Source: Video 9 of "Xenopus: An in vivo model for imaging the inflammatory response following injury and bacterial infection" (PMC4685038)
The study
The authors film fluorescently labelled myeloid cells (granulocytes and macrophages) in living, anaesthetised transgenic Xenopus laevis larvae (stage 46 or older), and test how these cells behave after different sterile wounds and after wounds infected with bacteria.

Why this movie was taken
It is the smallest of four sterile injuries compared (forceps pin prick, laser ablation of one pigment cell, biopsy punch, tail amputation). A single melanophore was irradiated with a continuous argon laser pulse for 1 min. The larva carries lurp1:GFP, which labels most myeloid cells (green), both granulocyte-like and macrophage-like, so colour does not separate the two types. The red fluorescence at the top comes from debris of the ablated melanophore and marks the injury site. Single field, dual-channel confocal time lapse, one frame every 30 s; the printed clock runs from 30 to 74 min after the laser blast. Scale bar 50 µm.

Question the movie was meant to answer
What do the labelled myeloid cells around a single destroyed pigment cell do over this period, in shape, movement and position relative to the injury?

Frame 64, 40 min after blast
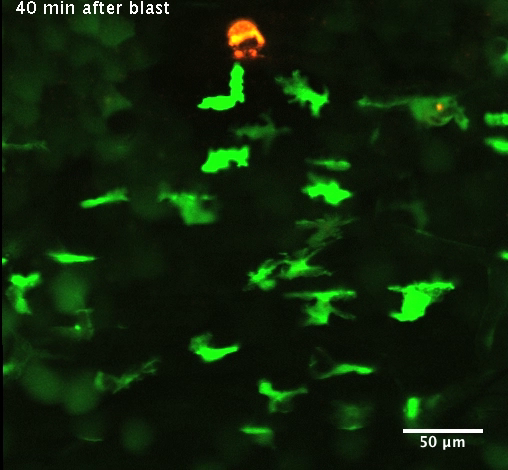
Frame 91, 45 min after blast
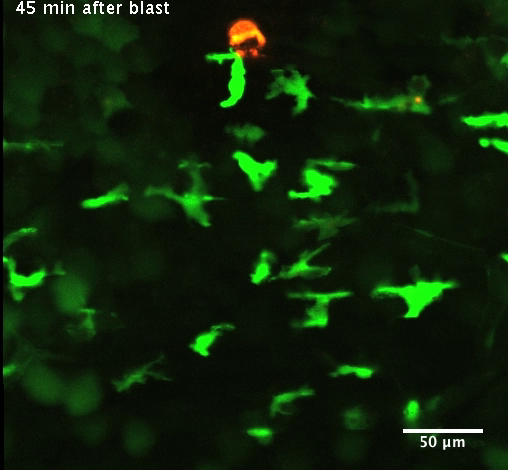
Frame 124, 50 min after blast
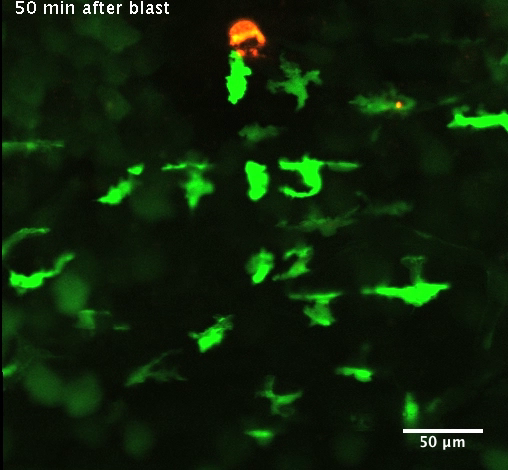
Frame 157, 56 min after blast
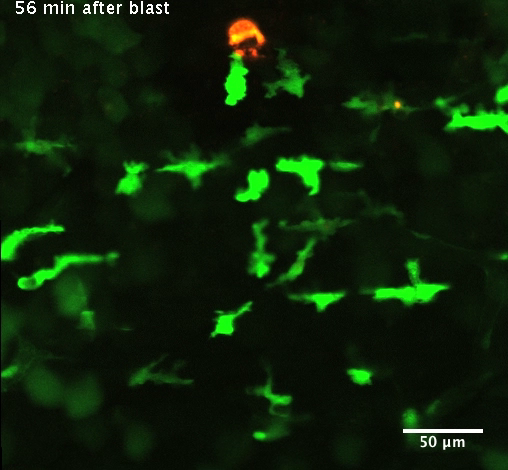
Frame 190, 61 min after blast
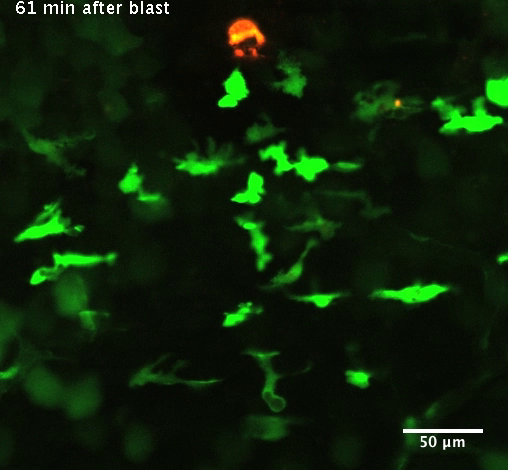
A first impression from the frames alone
Cells may collect where each track passes closest to the dead melanophore, forming a column beneath it. Seen: flank cells on both sides move inward along the axis. By 64-74 min the first visitor, a dim cell, two bright bodies, a compact cell and an oblique bar-shaped cell are stacked roughly beneath the remnant on successive lines. Inference: a cell confined to a one-dimensional track and following a point attractant should stop where its track comes nearest the source. It would not have to reach the source. This would explain inward movement from both flanks, few contacts, and convergence on the middle of the field rather than on the remnant itself. The remnant lies almost above the field centre, so this movie cannot exclude a central focus or selection effect.

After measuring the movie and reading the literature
Immune cells line up beneath a dead pigment cell
In one living tadpole, immune cells near a laser-killed pigment cell moved inward along the muscle-fibre direction from both sides and gathered in a short column beneath it, but only two or three were seen to reach the column and the cause is untested.

This is one larva. No movie of the paper shows unablated muscle or an off-centre point injury in muscle, so what draws the cells together cannot be tested here.

A tadpole's tail muscle is made of parallel fibres between oblique segment boundaries. One pigment cell over that muscle was killed by laser and the labelled immune cells around it were filmed from 30 to 74 minutes. The first reader proposed that each cell slides along its own line and stops where the line passes closest to the dead cell.

The inward movement is real. In the upper field 17 of 24 off-axis track segments moved inward by more than 5 µm, one moved outward and six hardly moved. Velocity changes sign beneath the remnant. Objects within 20 µm of the axis rose from 1 of 15 to 6 of 16; only the final count clearly exceeds an even spread (p=0.01).

The column is short. Below about 140 µm nothing accumulates, although a weak inward bias remains. The lines are not fixed either: several cells climb across fibres and one sinks away from the source while on the axis.

The mechanism fits in part. Near the injury, motion along the fibres follows the direction of the remnant strongly (slope 1.46), while motion across them does not (0.09, interval spanning zero). Somewhat deeper, however, cells do climb toward it (0.49, interval above zero), so the fibres bias movement without imprisoning cells. Stopping is the weakest part. Only three off-axis segments came within 20 µm, two of which clearly stayed; three other long tracks paused 30-38 µm away. Near-axis cells became almost still while far ones kept moving, but the far ones had also slowed by half.

Three readings remain alive. The field centre lies 6 µm from the remnant and fits as well. Several cells start at segment boundaries, and on some lines the fibre midpoint lies beneath the remnant; one cell on the nearest line speaks against this. Meeting other cells may also halt them. In the authors' light-stimulated fin control, directions look spread along one axis, so alignment alone need not mean injury.

The paper reports migration toward the injury and marks the fibres, without separating the two directions. Fibres limiting a cell's response to a gradient are known for cancer cells in collagen. This may be a living example around a point injury; it awaits off-centre and unwounded controls.

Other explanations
1. Cells leave the intersomitic spaces and settle near the fibre middle, regardless of the remnant. FOR: with Fig. 3C registered on the melanophore, several starting cells lie on or near the boundaries, and at y about 165-180 the fibre midpoint (about 250-270 px) nearly coincides with the remnant. AGAINST: at y about 100 the midpoint is about 333 px but the first visitor stopped near 235. That is one cell on one line, and the registration is by eye (10-15 µm error). Likelihood 0.2.

2. Field centre, edge selection, or response to the imaging light. FOR: the centre is only 6 µm from the remnant and fits equally well. The paper's light-stimulated, unwounded fin cells also look spread along one axis in Fig. 5I (the Rayleigh test used there does not detect a two-way preference), so an axis preference may need no wound. AGAINST: 6 of 8 early non-edge cells moved inward by >10 µm; off-centre fin wounds show drift to the wound side with no reversal at mid-field. Fin is not muscle. Likelihood 0.12.

3. Stopping by contact with other cells or swarming signals. FOR: bodies from left and right at y about 165 halted 25-30 µm apart; stacked cells lie close together. AGAINST: the first visitor halted without a visible labelled partner in contact. Likelihood 0.18 as main cause of the column; could combine with the main explanation.

4. Drift, focus or bleaching: excluded as cause of two-sided convergence.

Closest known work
Nearest in principle: PMC10081505 (opened, passages), breast cancer cells in aligned collagen with a serum gradient. Same: fibre direction filters response to a gradient. Different: cultured cancer cells, not a point injury. 
Nearest in setting: PMC4685038 (opened, the source): recruitment toward the wound, no directional split. 
PMC10508982 (opened, passages): zebrafish muscle stem cells leave the myoseptum and migrate in the myotome toward an injury; different cell, hours rather than minutes. It bears on rival 1. 
PMC7372224 (opened, passages): zebrafish neutrophils converge on laser wounds and cluster at the core; here few reach it. 
Macrophage cloaking (Uderhardt 2019) and neutrophil swarming (Lämmermann 2013) were seen only as citations, not opened. 
What is left as new: the measured along/across asymmetry of myeloid cells around a point injury in living muscle, and the column, in one larva.

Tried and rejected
Full-depth column: rejected. Strict one-dimensional tracks: rejected; cells change line by 20-36 µm and climb at y 205-300. Separating remnant from field centre: impossible here. Separating remnant from fibre midpoint: only one line and one cell help. General end of the signal: not the whole cause, since far cells kept moving, but they slowed by half. Neighbouring muscle segment as limit of response: suggestive only, mixed with distance. My earlier statement that one right-hand cell 'halted' about 75 µm short is withdrawn: its track ended there while it was still moving inward. Video 2 opened but not tracked (vessel movie, few cells).

